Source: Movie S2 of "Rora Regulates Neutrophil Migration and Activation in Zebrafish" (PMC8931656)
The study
The authors test whether the microRNA miR-99 and the ROR family of transcription factors have a role in neutrophil migration, using zebrafish larvae and human neutrophils.

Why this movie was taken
It is part of the drug tests on spontaneous neutrophil movement, without a wound or infection, in the head mesenchyme of living larvae 3 days after fertilisation. Four panels: DMSO (vehicle control, top left), SR3335 (RORα inverse agonist, top right), SR2211 (RORγ inverse agonist, bottom left), VPR66 (inverse agonist of both, bottom right). The matching figure gives 100, 100 and 25 µM; larvae were pretreated for 1 h. Neutrophils are green (the exact reporter line is not stated for this movie). Grey is bright field: the methods describe a maximum projection of fluorescence over a single bright-field slice. Coloured dots and lines are tracks of individual cells added by software; the colours appear only to tell tracks apart. One frame per minute, about 30 min; clock at top right (00:00 to 00:29). Scale bar 100 µm.

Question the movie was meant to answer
Does neutrophil movement in the head differ between the vehicle and each of the three compounds, and if so how?

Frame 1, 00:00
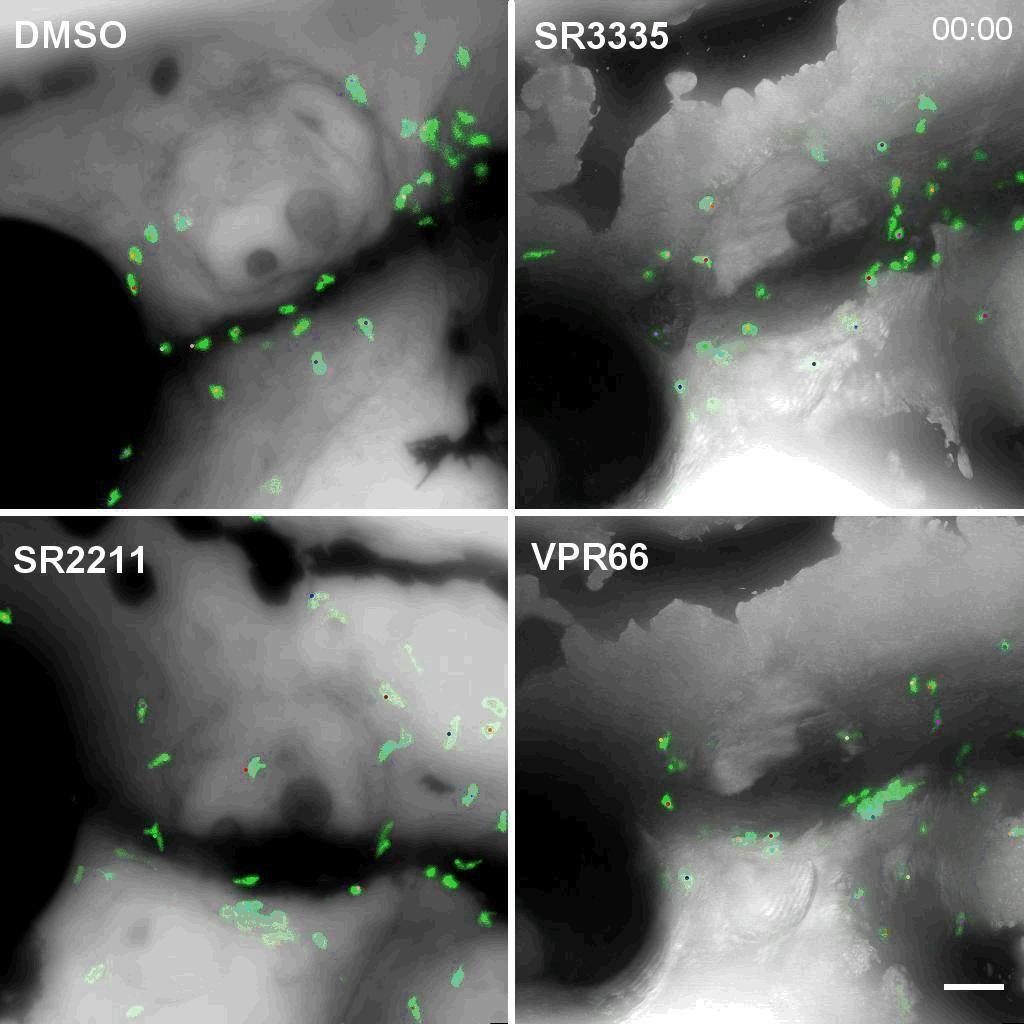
These are living zebrafish heads at 3 days, where neutrophils, the fast-crawling innate immune cells, normally patrol the loose mesenchyme without any wound to call them. From other work, such a cell crawls by pushing out an actin-rich front, driven by PI3K and Rac, while myosin II contracts its rear. RORα and RORγ are nuclear receptors that drive transcription, and inverse agonists lower their basal activity. Any effect through them should therefore come from altered gene expression, for which the 1 h pretreatment gives limited time; faster off-target effects are possible at these doses.

Neutrophils are present in all four heads, so no treatment has removed them. In the DMSO larva they lie behind the pigmented eye, beneath the ear with its two dark otoliths, and in a group behind the ear. Most are compact or oval. Several in the SR2211 larva are already elongated, which suggests polarisation, and its ventral tissue holds a cluster; the VPR66 larva has a dense elongated group below and behind the ear. The tissue outline is ragged under SR3335 and VPR66, perhaps from surface damage or only from the bright-field slice.

Tracks are still single points, so speed and direction remain unknown, and each condition is one larva.

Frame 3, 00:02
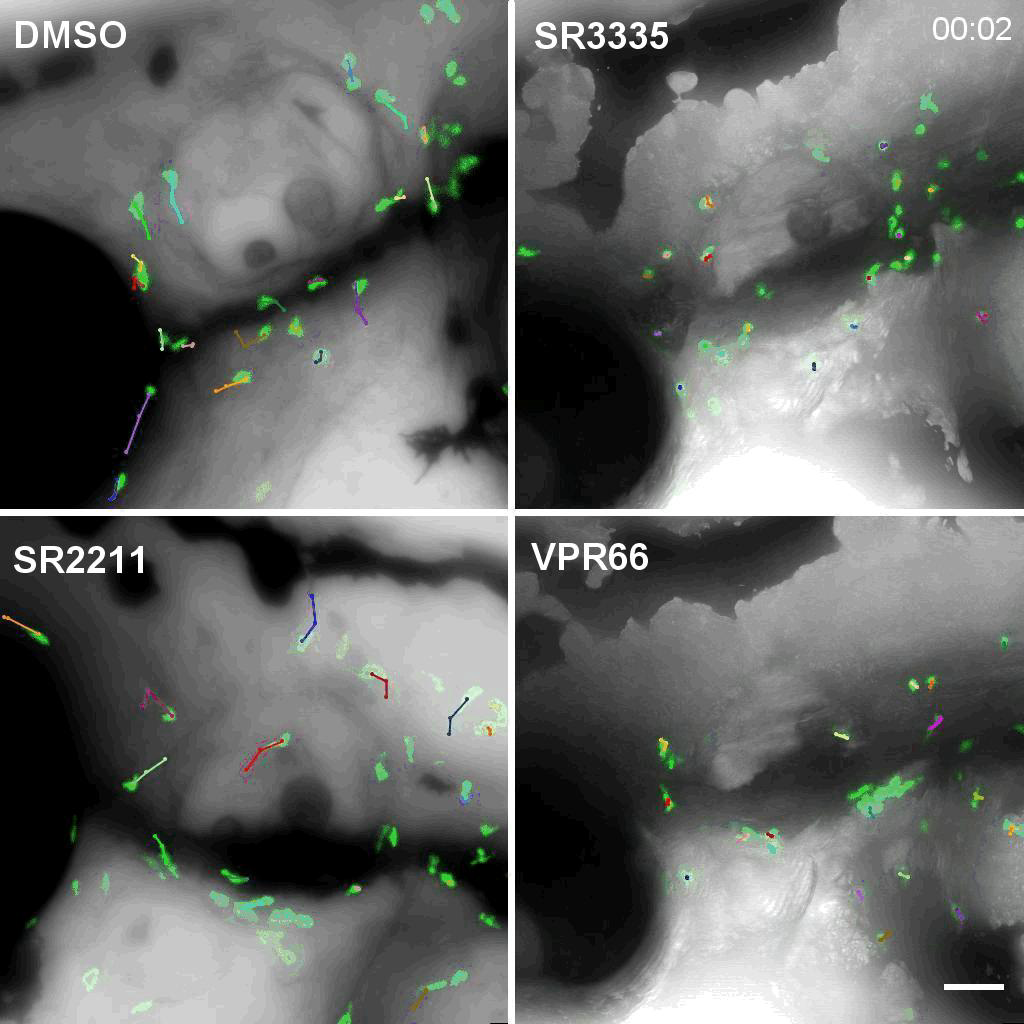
Neutrophils in the DMSO and SR2211 larvae are crawling actively, while most under SR3335 barely leave their starting points and those under VPR66 make only short shifts. In two minutes many DMSO cells advance by more than a cell length, and this remains true once the larva's own dorsal slide of about 13–20 µm is subtracted. Two cells between eye and ear head dorsally, but a close neighbour goes ventrally and others take different paths below the ear, which fits patrolling rather than recruitment to one source. Several cells that were compact are now elongated, as expected if they have polarised. Under SR2211 neutrophils also travel in varied directions, and the ventral cluster loosens into separate cells.

SR3335 cells stay small and mostly rounded. The exception is a long cell above the eye, which crawls anteriorly by about 15 µm in the first minute and is reaching the edge of the view, so at least one cell keeps polarity and traction. For the rest, losing rear contraction alone would probably leave stretched tails, so weak front protrusion or polarity seems likelier. Reduced RORα activity could link SR3335 and VPR66, but so could toxicity: both larvae have ragged tissue outlines. Two minutes cannot separate these, or a pause from lasting arrest.

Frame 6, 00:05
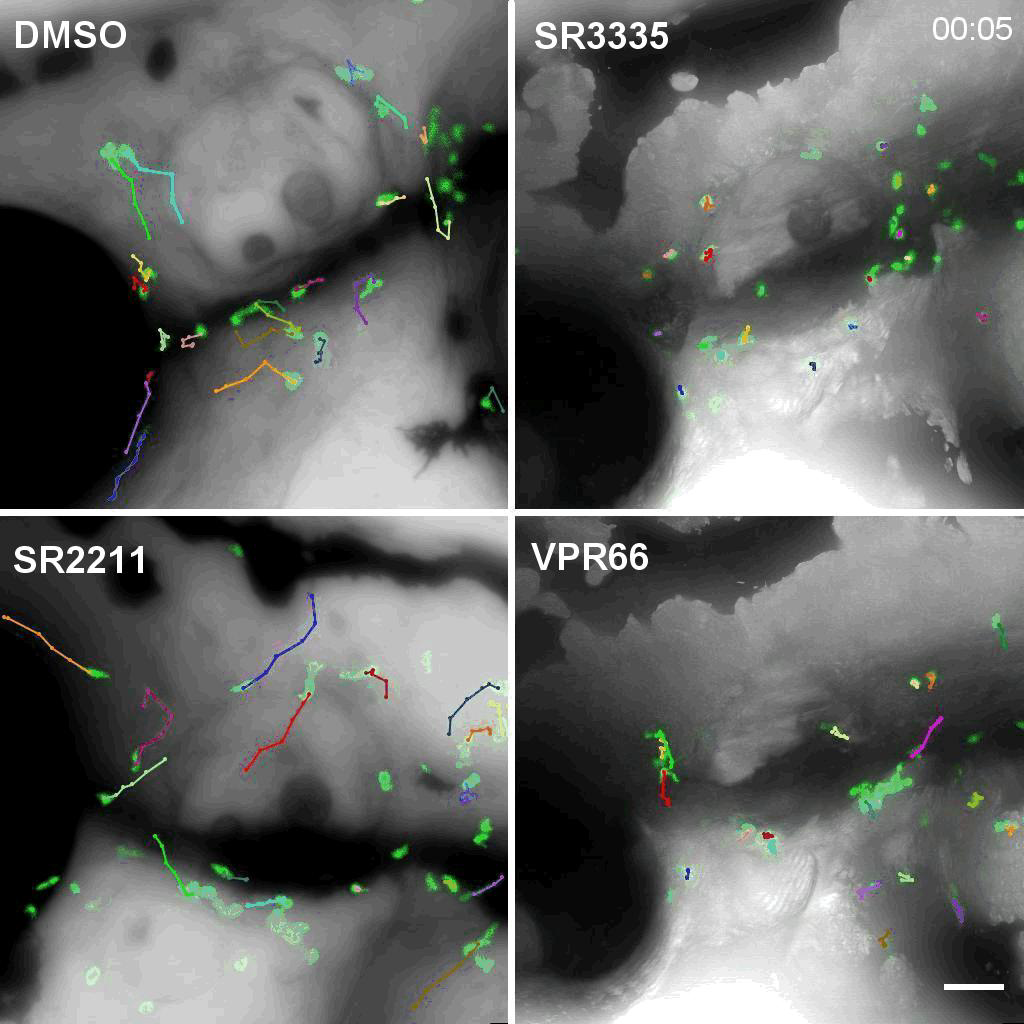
The difference between treatments now persists: nearly all SR3335 neutrophils are arrested, whereas those under DMSO and SR2211 keep relocating their fronts and crawling. DMSO cells vary. Two cells between eye and ear meet after one turns sharply, a cell behind the ear reverses, and several beside the eye merely jitter. Such turns need no wound signal; a new actin-rich front probably outcompetes the old one. The meeting could be attraction or chance, or depth overlap in the projection.

Several SR2211 cells follow long, fairly straight paths, implying stable polarity. Another joins the ventral group, so that group is exchanging members rather than simply loosening.

SR3335 cells mostly fluctuate within about a body width, making a brief shared pause less likely, although the long cell above the eye has crawled anteriorly almost out of view. Meanwhile a rounded piece of that larva's dorsal surface, about 50 µm across, hangs by a thinning neck and is free by 00:04, so tissue is being shed while the cells are stalled. VPR66 is less uniform than I suggested: a cell behind the eye stretches and climbs dorsally, and another reaches the dense group, while most barely move. Some cells therefore retain working motility machinery; partial inhibition at the lower dose or uneven toxicity could explain this.

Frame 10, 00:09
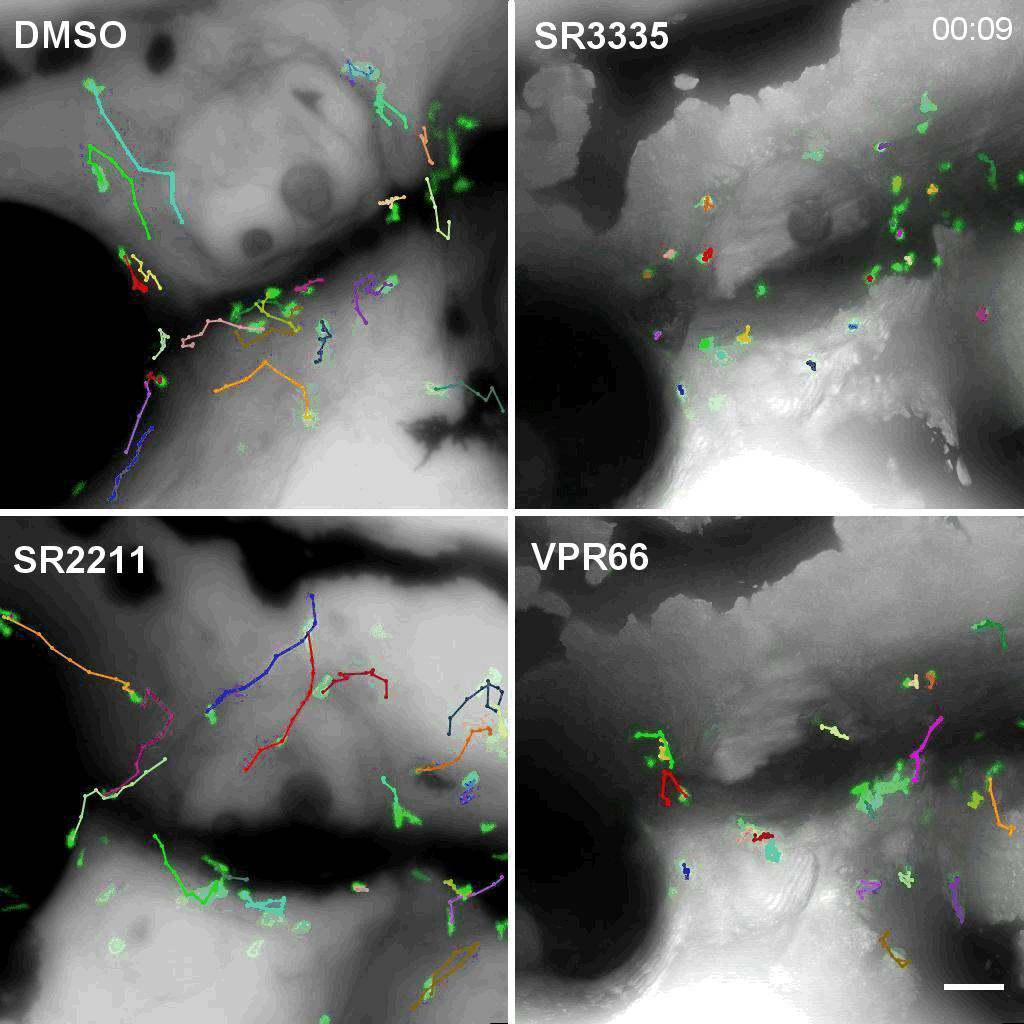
Neutrophils in the DMSO larva are switching between pausing and crawling. A cell that had jittered beside the eye now runs beneath the ear and joins the group there, so a short pause need not mean lost motility. The two cells that met between eye and ear part, one continuing dorsally and the other doubling back ventrally, which argues against lasting attraction.

SR2211 cells remain mobile but also turn: one anterior to the ear bends ventrally and another near the ventral edge nearly retraces its path. I gave too much weight to their straight paths; polarity is being reset here too.

Most SR3335 cells stay in place, but one behind the ear stretches and crawls ventrally by about 40 µm in four minutes, so a few cells can still turn cytoskeletal activity into traction. Under VPR66, a posterior cell climbs dorsally and the climber behind the eye turns back ventrally, while most stay local. Ragged tissue therefore does not by itself predict arrest; different doses, RORα inhibition or toxicity all remain possible.

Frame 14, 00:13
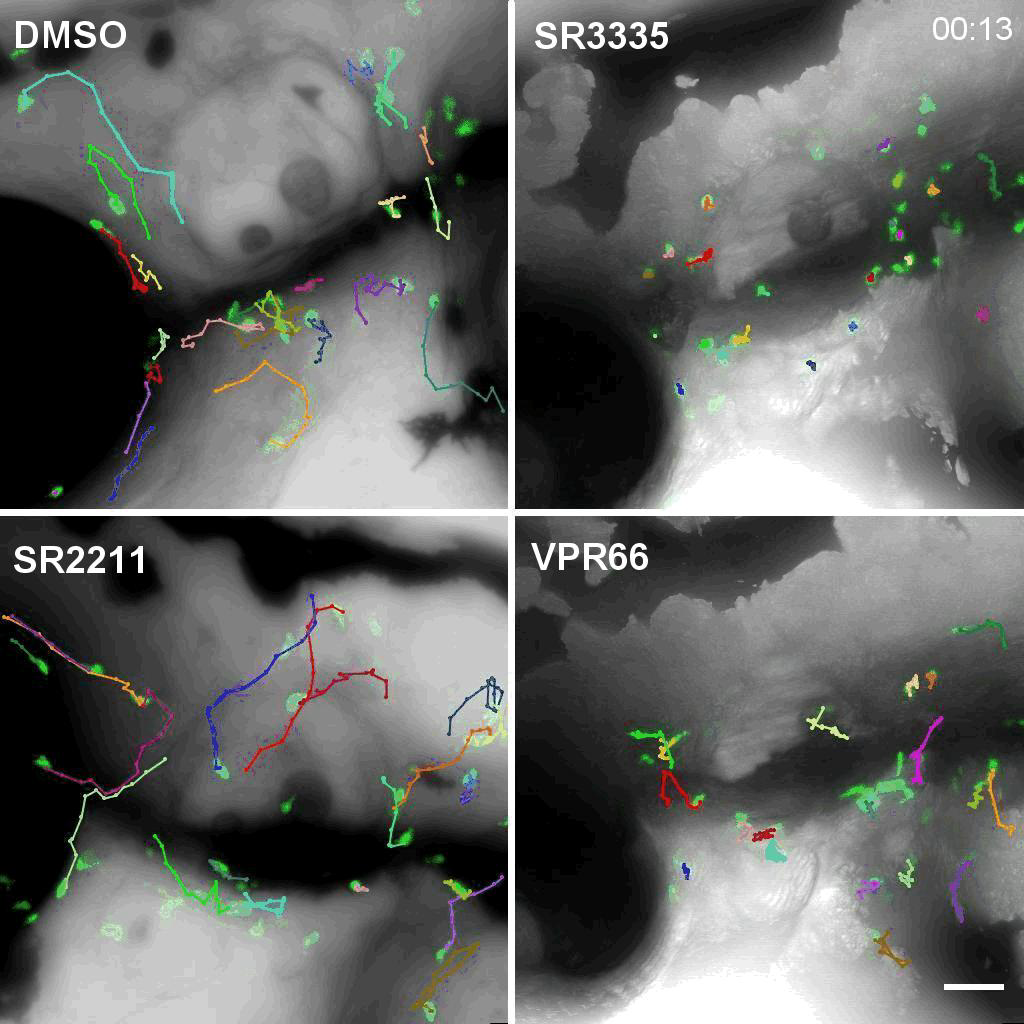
Neutrophils in the DMSO larva keep renewing their direction: a cell that had jittered beside the eye now runs dorsally along its margin, another behind the ear turns dorsally, and one below the ear hooks back anteriorly. This is more evidence that a pause here is reversible.

Under SR2211, a second cell crawls along nearly the same route an earlier neutrophil took from above the eye, and another enters a path used in front of the ear. Shared routes could reflect tissue gaps or matrix guiding the cells, or a trail left by the first; chance and overlap in depth remain possible. RORγ inhibition has not visibly blocked crawling or turning.

Under SR3335, a cell ahead of the ear elongates and shifts about a body length, so arrest is not absolute, but its neighbours stay put. VPR66 cells still mostly reshape and shuttle: one over the ear doubles back and a posterior one creeps anteriorly. They can polarise, but rarely turn this into sustained travel.

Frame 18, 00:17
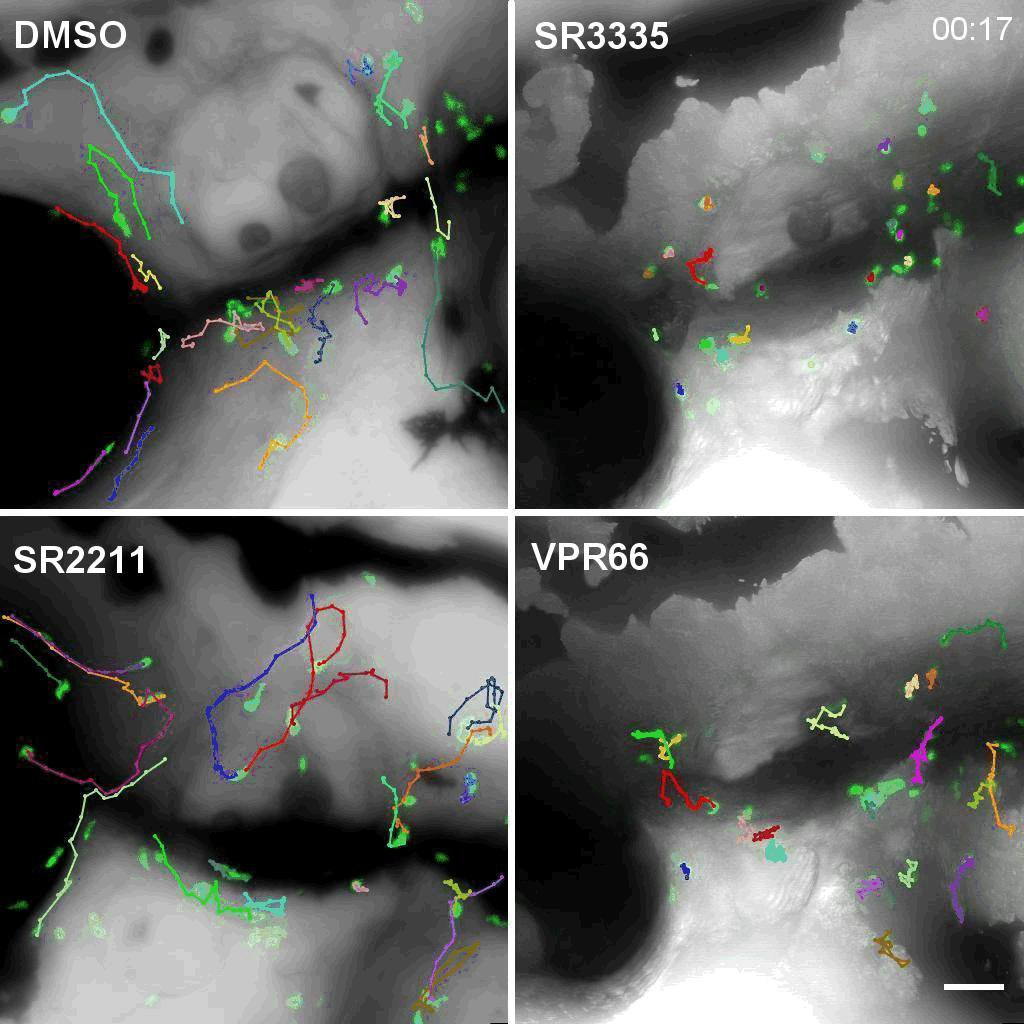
Neutrophils under SR2211 share routes without being bound to them. The second cell on the path from above the eye keeps going toward the ear where its predecessor turned ventrally. Farther dorsally, another follows an earlier track, then leaves it ventrally as an elongated cell, and a third completes a loop and turns back ventrally. That weakens my suggestion of a strong guiding trail or narrow tissue channel. Gaps may bias direction, but each cell still seems to choose its own front.

DMSO cells show the same mix: one behind the ear keeps crawling dorsally, another runs on along the eye margin, and more neutrophils appear behind the ear, perhaps arriving from outside the view or another depth.

Under SR3335, the cell that had elongated ahead of the ear now bends ventrally, so it can still steer, yet its neighbours remain in place. This heterogeneity suggests that the machinery persists but is rarely engaged. VPR66 cells mostly shuttle locally, with short advances behind the eye and posteriorly. RORα loss and toxicity remain unresolved.

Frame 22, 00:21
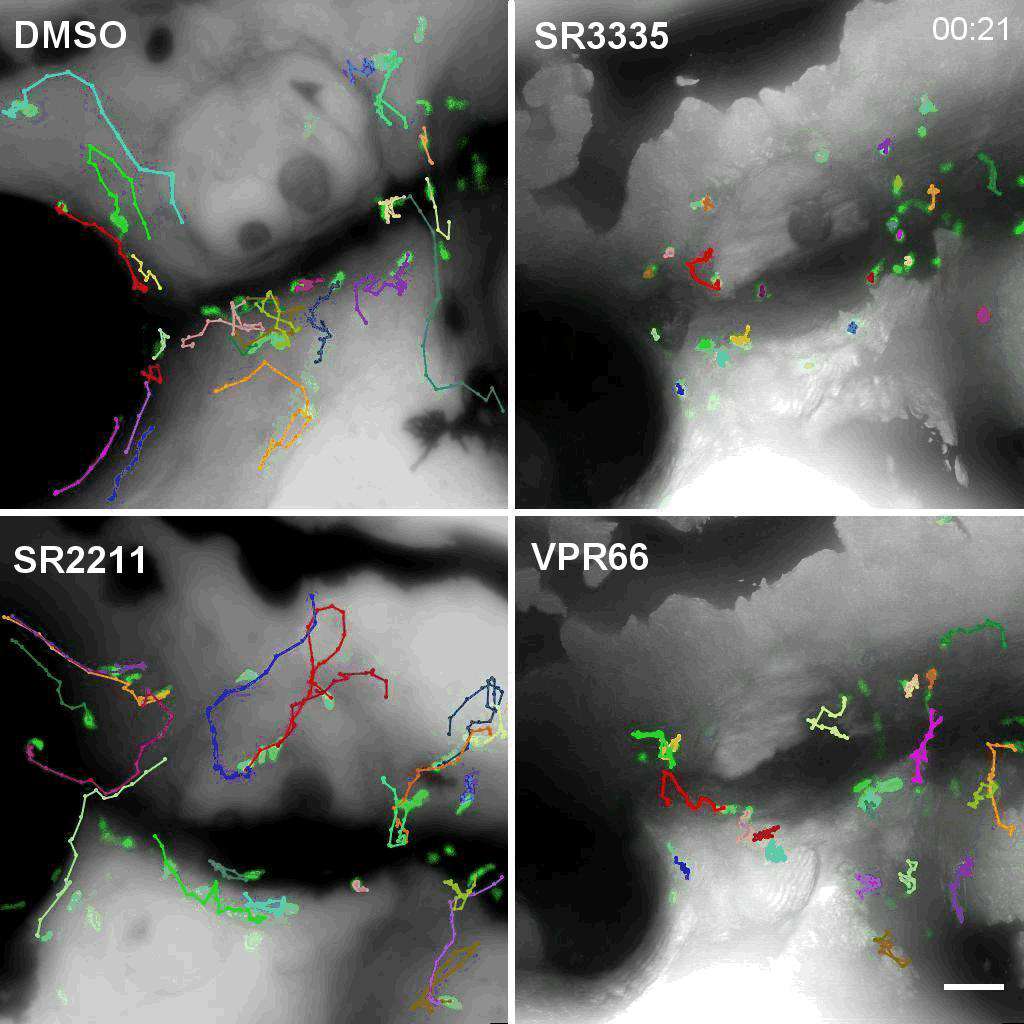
Neutrophils under SR2211 keep reusing the same stretches of tissue. One crawls ventrally along a route already taken above the ear and slows beside a neutrophil already there, an untracked neighbour moves dorsally onto another old path, and an elongated cell lies along the route behind the ear. I may have discounted guidance too far: tissue gaps or matrix could bias choice without dictating it, since the looping cell crosses its own path and veers off. The slowing could be contact, a shared local cue or chance.

DMSO cells still reset polarity. The long-distance crawler behind the ear turns anteriorly and reaches a cell lingering at the ear margin, the one below the ear doubles back, and the dorsal runner reverses.

Under SR3335, the bending cell ahead of the ear creeps on and one behind the ear moves ventrally by about a body length, roughly 30 µm; most stay put. VPR66 cells mostly make short moves, but the one that turned ventrally behind the eye keeps going posteriorly below the ear and is now about 120 µm from that turn, so sustained polarity is not lost in every cell. The contrast has now lasted 21 minutes, which fits sustained suppression but does not separate RORα effects from toxicity.

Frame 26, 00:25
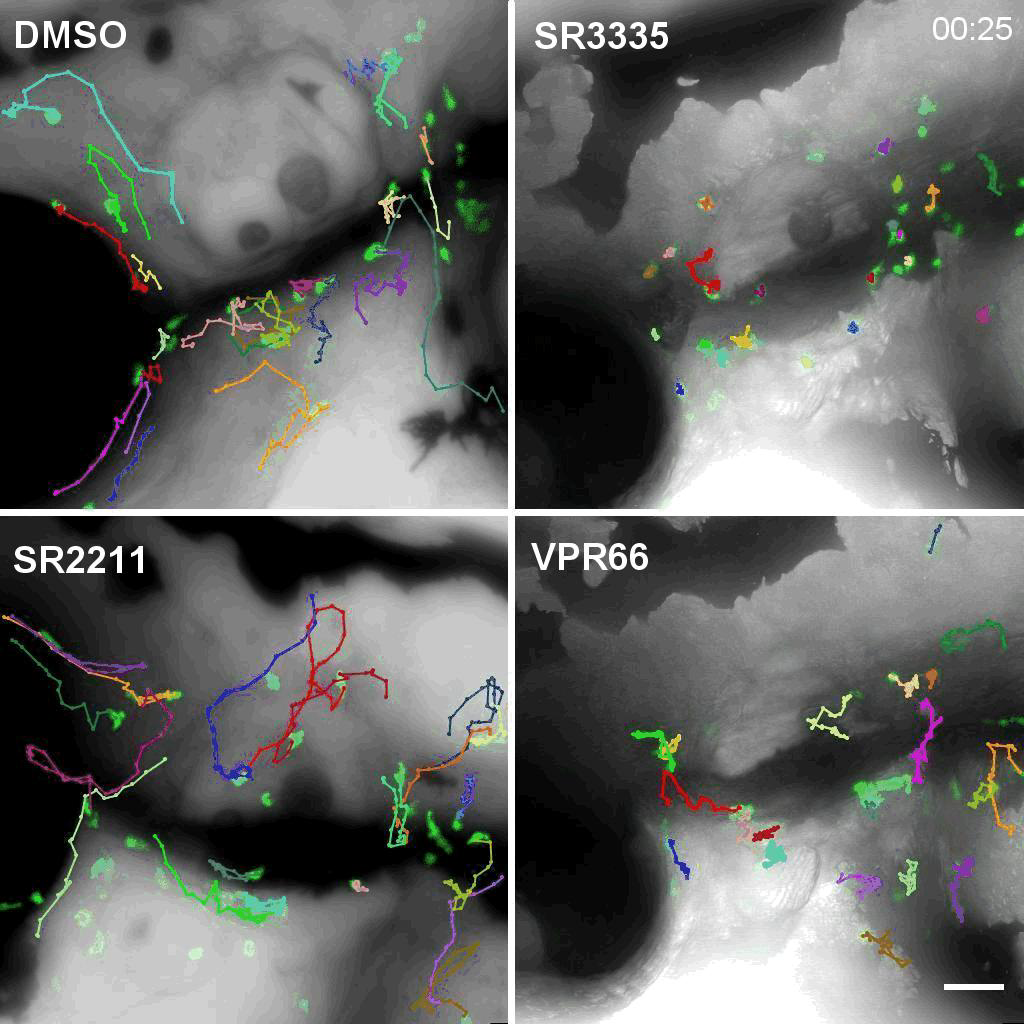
Neutrophils under SR2211 meet and part again, so contact did not hold them. Of the small group above the ear, the cell that had crawled in along the used route turns back dorsally, another stays, and an untracked one leaves ventrally; nearby, the formerly looping cell also turns dorsally. A cell near the eye reverses along its old route, while a posterior one arcs dorsally as a strongly elongated cell. They can probably still move the protrusive front to a new side with RORγ inhibited.

In the DMSO larva, the long-distance crawler likewise leaves the cell at the ear margin, heading ventrally, and another neutrophil moves away anteriorly from the group beneath the ear, so that group also loses members. The anterior dorsal runner doubles back, and another cell climbs the eye margin.

SR3335 cells remain nearly fixed; even the steerable cell ahead of the ear has all but stopped. Under VPR66, several make short advances, mostly anteriorly, and a small signal newly tracked near the ragged dorsal edge shifts ventrally, though its identity is uncertain. Suppression there is still partial, and its cause unresolved.

